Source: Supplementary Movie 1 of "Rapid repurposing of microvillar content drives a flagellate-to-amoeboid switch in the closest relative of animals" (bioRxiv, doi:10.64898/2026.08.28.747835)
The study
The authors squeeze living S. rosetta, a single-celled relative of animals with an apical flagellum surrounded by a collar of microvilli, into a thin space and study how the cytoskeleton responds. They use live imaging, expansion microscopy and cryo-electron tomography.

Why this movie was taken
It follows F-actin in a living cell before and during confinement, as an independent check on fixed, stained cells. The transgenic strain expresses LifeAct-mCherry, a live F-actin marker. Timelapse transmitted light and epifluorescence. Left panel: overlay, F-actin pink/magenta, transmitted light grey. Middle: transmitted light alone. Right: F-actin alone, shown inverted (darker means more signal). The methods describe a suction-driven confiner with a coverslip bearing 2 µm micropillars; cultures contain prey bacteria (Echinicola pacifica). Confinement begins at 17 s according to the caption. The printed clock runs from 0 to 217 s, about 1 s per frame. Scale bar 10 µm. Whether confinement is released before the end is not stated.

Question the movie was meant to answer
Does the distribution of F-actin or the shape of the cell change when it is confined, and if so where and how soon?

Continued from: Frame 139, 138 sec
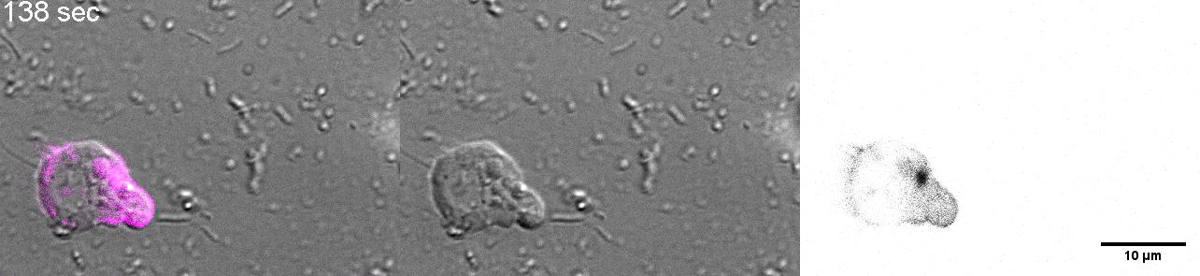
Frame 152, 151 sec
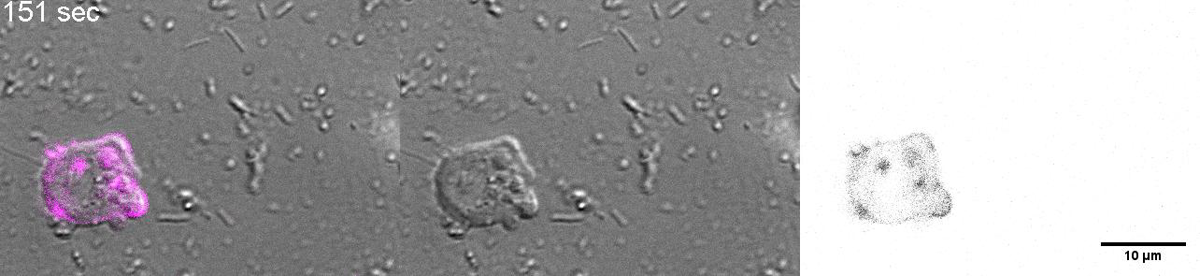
The cell releases pressure through the weakly labelled edge between the collar and the second focus, the stretch left without a clear rim at 138 s. That edge lifts by 140 s, and by 144 s a smooth bleb reaches about 2 µm with almost no LifeAct-mCherry. A faint rim is present by 149 s and clearer by 151 s. The bleb meanwhile broadens down the adjoining flank, whose edge is still actin-poor, so the weak spot appears to spread sideways as cortex returns behind it.

The second focus fades steeply between 144 and 151 s, reinforcing the view that such foci are temporary. Its actin may disperse or supply new cortex, but the movie cannot distinguish these. Weaker spots come and go around the presumed nucleus; they could be one moving structure or several short-lived ones.

The old protrusion withdraws roughly another 1 µm, its rim brightest near 143 s and then fading, while a small unlabelled bleb appears near its base by 149 s. The former collar remains thin and patchy, with small actin clusters where its flanks were.

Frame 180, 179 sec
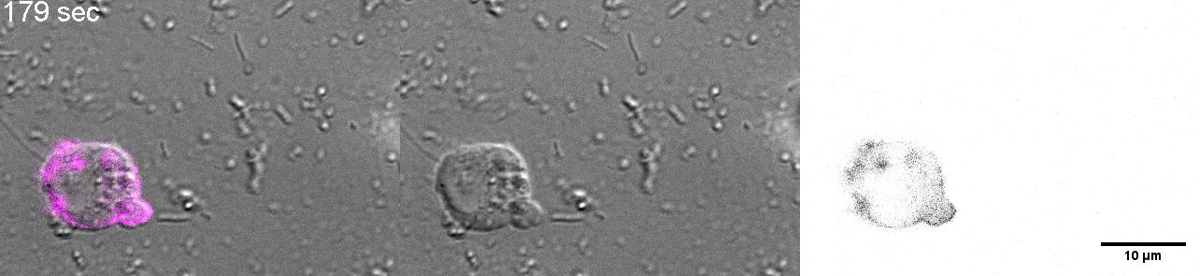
The cell runs several overlapping bleb cycles, then rounds up behind a single new large outlet. The small bleb near the old protrusion's base spreads along that flank toward the collar by 156–160 s, staying actin-poor until a thin LifeAct-mCherry line secures that edge by 170 s. A second bleb, opposite the collar, is unlabelled at 156 s, rimmed by 160–165 s and withdrawn by 170 s: roughly 15 s from outflow to recovery. A shallow bulge also lifts briefly from the collar-side margin around 158–162 s, so even the former collar's edge can yield.

As these lobes flatten and the old protrusion's remnant is absorbed, a smooth bleb about 4 µm wide emerges near its former base by 170 s. Pressure has probably escaped through the next weak site. Reporter fills it by 174 s and labels it strongly by 179 s, with little retraction yet.

A LifeAct patch near one former collar flank peaks around 160 s, fades, then returns at 174 s, while another, deeper in the body, brightens around 170 s. Such pulses suggest intermittent actin assembly or contraction, without clear timing to individual blebs. Actin on the collar side regathers into a patchy crescent, up to about a quarter of the reporter, so part of the earlier loss there was reversible without the paired flanks returning.

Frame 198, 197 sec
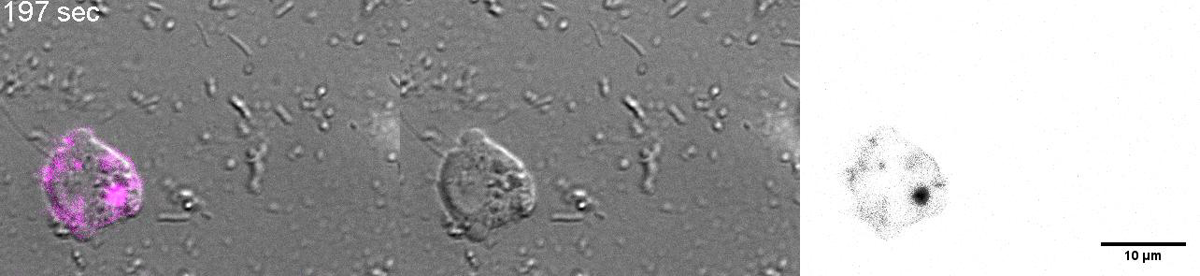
The cell pulls in its last large outlet and gathers the F-actin focus holding the most signal so far under confinement. The strongly rimmed bleb opposite the collar holds until about 182 s, narrows to a pointed knob by 188 s and is absorbed by 191–194 s, about 20 s after it appeared. A bulge less than 1 µm high lifts from the collar-side margin at 180–186 s and settles back by about 192 s.

A small LifeAct-mCherry spot appears near the retracting bleb's base at 185 s and grows in place to about 2 µm by 197 s, among the granules, when it holds about a fifth of the cell's reporter. As it grows, the rim of the old bleb weakens and the edge between collar and bleb side straightens, as if under tension. Actin drawn inward by contraction, probably myosin-driven, fits best; local polymerization, perhaps around a vacuole, is also possible. The deeper patch nearer the collar fades after 188 s, again showing that foci are temporary.

Two actin-poor blebs then open at opposite ends of the collar-side crescent, one by 191–194 s, the other by 194 s, with faint reporter entering the latter by 197 s. Contraction elsewhere has probably redirected pressure to these weak margins. Most bacteria stay in place.

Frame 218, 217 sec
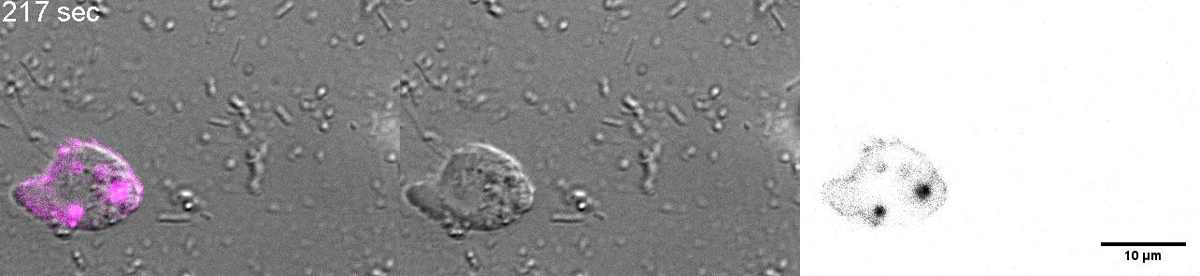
The cell drives fluid out through the middle of its collar-side actin crescent, a margin that had only bulged slightly before. A smooth bleb without visible LifeAct-mCherry appears there by 200 s, is about 3 µm wide by 204 s and fills with reporter by 207 s. A small secondary bleb then buds from its margin and broadens by 210 s beyond a LifeAct-lined boundary. As that boundary fades, reporter enters by 214 s and brightens to 217 s, while granules stay behind. The two blebs at the crescent's ends meanwhile gain actin and flatten.

A diffuse patch near the new outlet's base condenses into an intense focus by 214–217 s, while the earlier focus persists, slightly smaller. Local contraction or polymerization could do this.

The movie ends mid-cycle. Most bacteria remain in place, so there is no sign of release. Flattening, a cortical actin rim and the first bleb all came within about 3 s of confinement. Since then the collar's bright flanks have dispersed and F-actin has shifted repeatedly between cortex and temporary foci. The probable flagellum still extends at least 7 µm from the former collar side. Collar loss and blebbing have therefore occurred without complete flagellar retraction.

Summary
*S. rosetta* normally concentrates F-actin in the microvilli of its apical collar. Until about 12 s this cell stays round (7–8 µm), with LifeAct-mCherry strongest in two collar flanks and no resolvable cortical rim: its edge is dimmer than its interior. From 13 to 16 s flow, probably from the descending confiner, turns and carries it intact.

Flattening begins at 17 s. By 20 s the cell is about 12 µm wide, an F-actin rim encloses much of the body and a smooth, actin-poor bleb has appeared. Blebs then recur until the end. Membrane bulges out, reporter and granules usually follow, a LifeAct rim forms within several seconds, and many blebs retract or merge into the body, some within 15–20 s. Internal pressure and cortical contraction, probably by myosin, would explain this. One outlet becomes a long protrusion, longest near 106 s and then steadily withdrawn. Over the same period the collar dissolves: its side of the cell falls from about half of the reporter signal at 20–28 s to about a tenth near 130 s, while the total hardly changes. Some actin later regathers there as patches and a crescent, but the paired flanks do not return. A filament, probably the flagellum, stays extended. Most bacteria stay in place, and no release is evident.

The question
Yes, both change, within about 3 s of confinement. The cell widens at 17–18 s. At 20 s, the first sharp view, the rim is more than twice as bright as the interior, rising to more than three times by 21–23 s, against 0.6–0.8 before confinement. Thinning and refocusing contribute, but diffuse reporter alone should not peak at the edge, so a new or greatly strengthened cortex is the best reading. Blur at 18–19 s prevents ordering shape and cortex more finely. Actin then lines a previously bare rim by 28–35 s, leaves the collar over roughly 100 s, and collects in transient foci. Frames at 0, 20, 42, 119 and 217 s show this.

The movie answers clearly for shape and redistribution in this cell, but only partly for mechanism. The field edge cuts off part of the collar at first, so its early share is a minimum. There is no unconfined control, no test of myosin or of polymerization versus transport, and total reporter is not total F-actin. Two labelled cells in a companion confinement movie also gain rims while their collars fade.

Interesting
The collar fades as the cortex is built and rebuilt, and one flank bends along the body's edge (30–39 s). Microvillar actin may supply the cortex. However, the first rim appears while the collar is still bright, so only a small early share, or new assembly, need be involved. That collar actin declines is clear; its destination is inferred. Photoconverting collar actin, with formin and Arp2/3 inhibitors, would test this.

Compact foci form and fade, the largest near 119 s and 200 s each holding about a fifth of the reporter. They could be contractile nodes, actin around vacuoles, or a stress or LifeAct artefact. I am confident they are transient, but not of their identity. Imaging myosin II with a membrane marker would help.

Some blebs stay nearly free of even diffuse reporter for seconds (87–93 s, 109–125 s). A small soluble protein should cross 2 µm faster, so a residual cortex may filter cytoplasm, or most reporter may be filament-bound; thin blebs could also look dim. Confidence is moderate. Free mCherry with a membrane dye would separate these.

Bleb sites move, often opening as another outlet is lined or retracts, and finally through the collar side (briefly near 160 and 183 s, broadly from 200 s). Shared pressure may seek the weakest cortex. The shifting sites are clear; the cause is speculative. Laser ablation of cortex could test it.

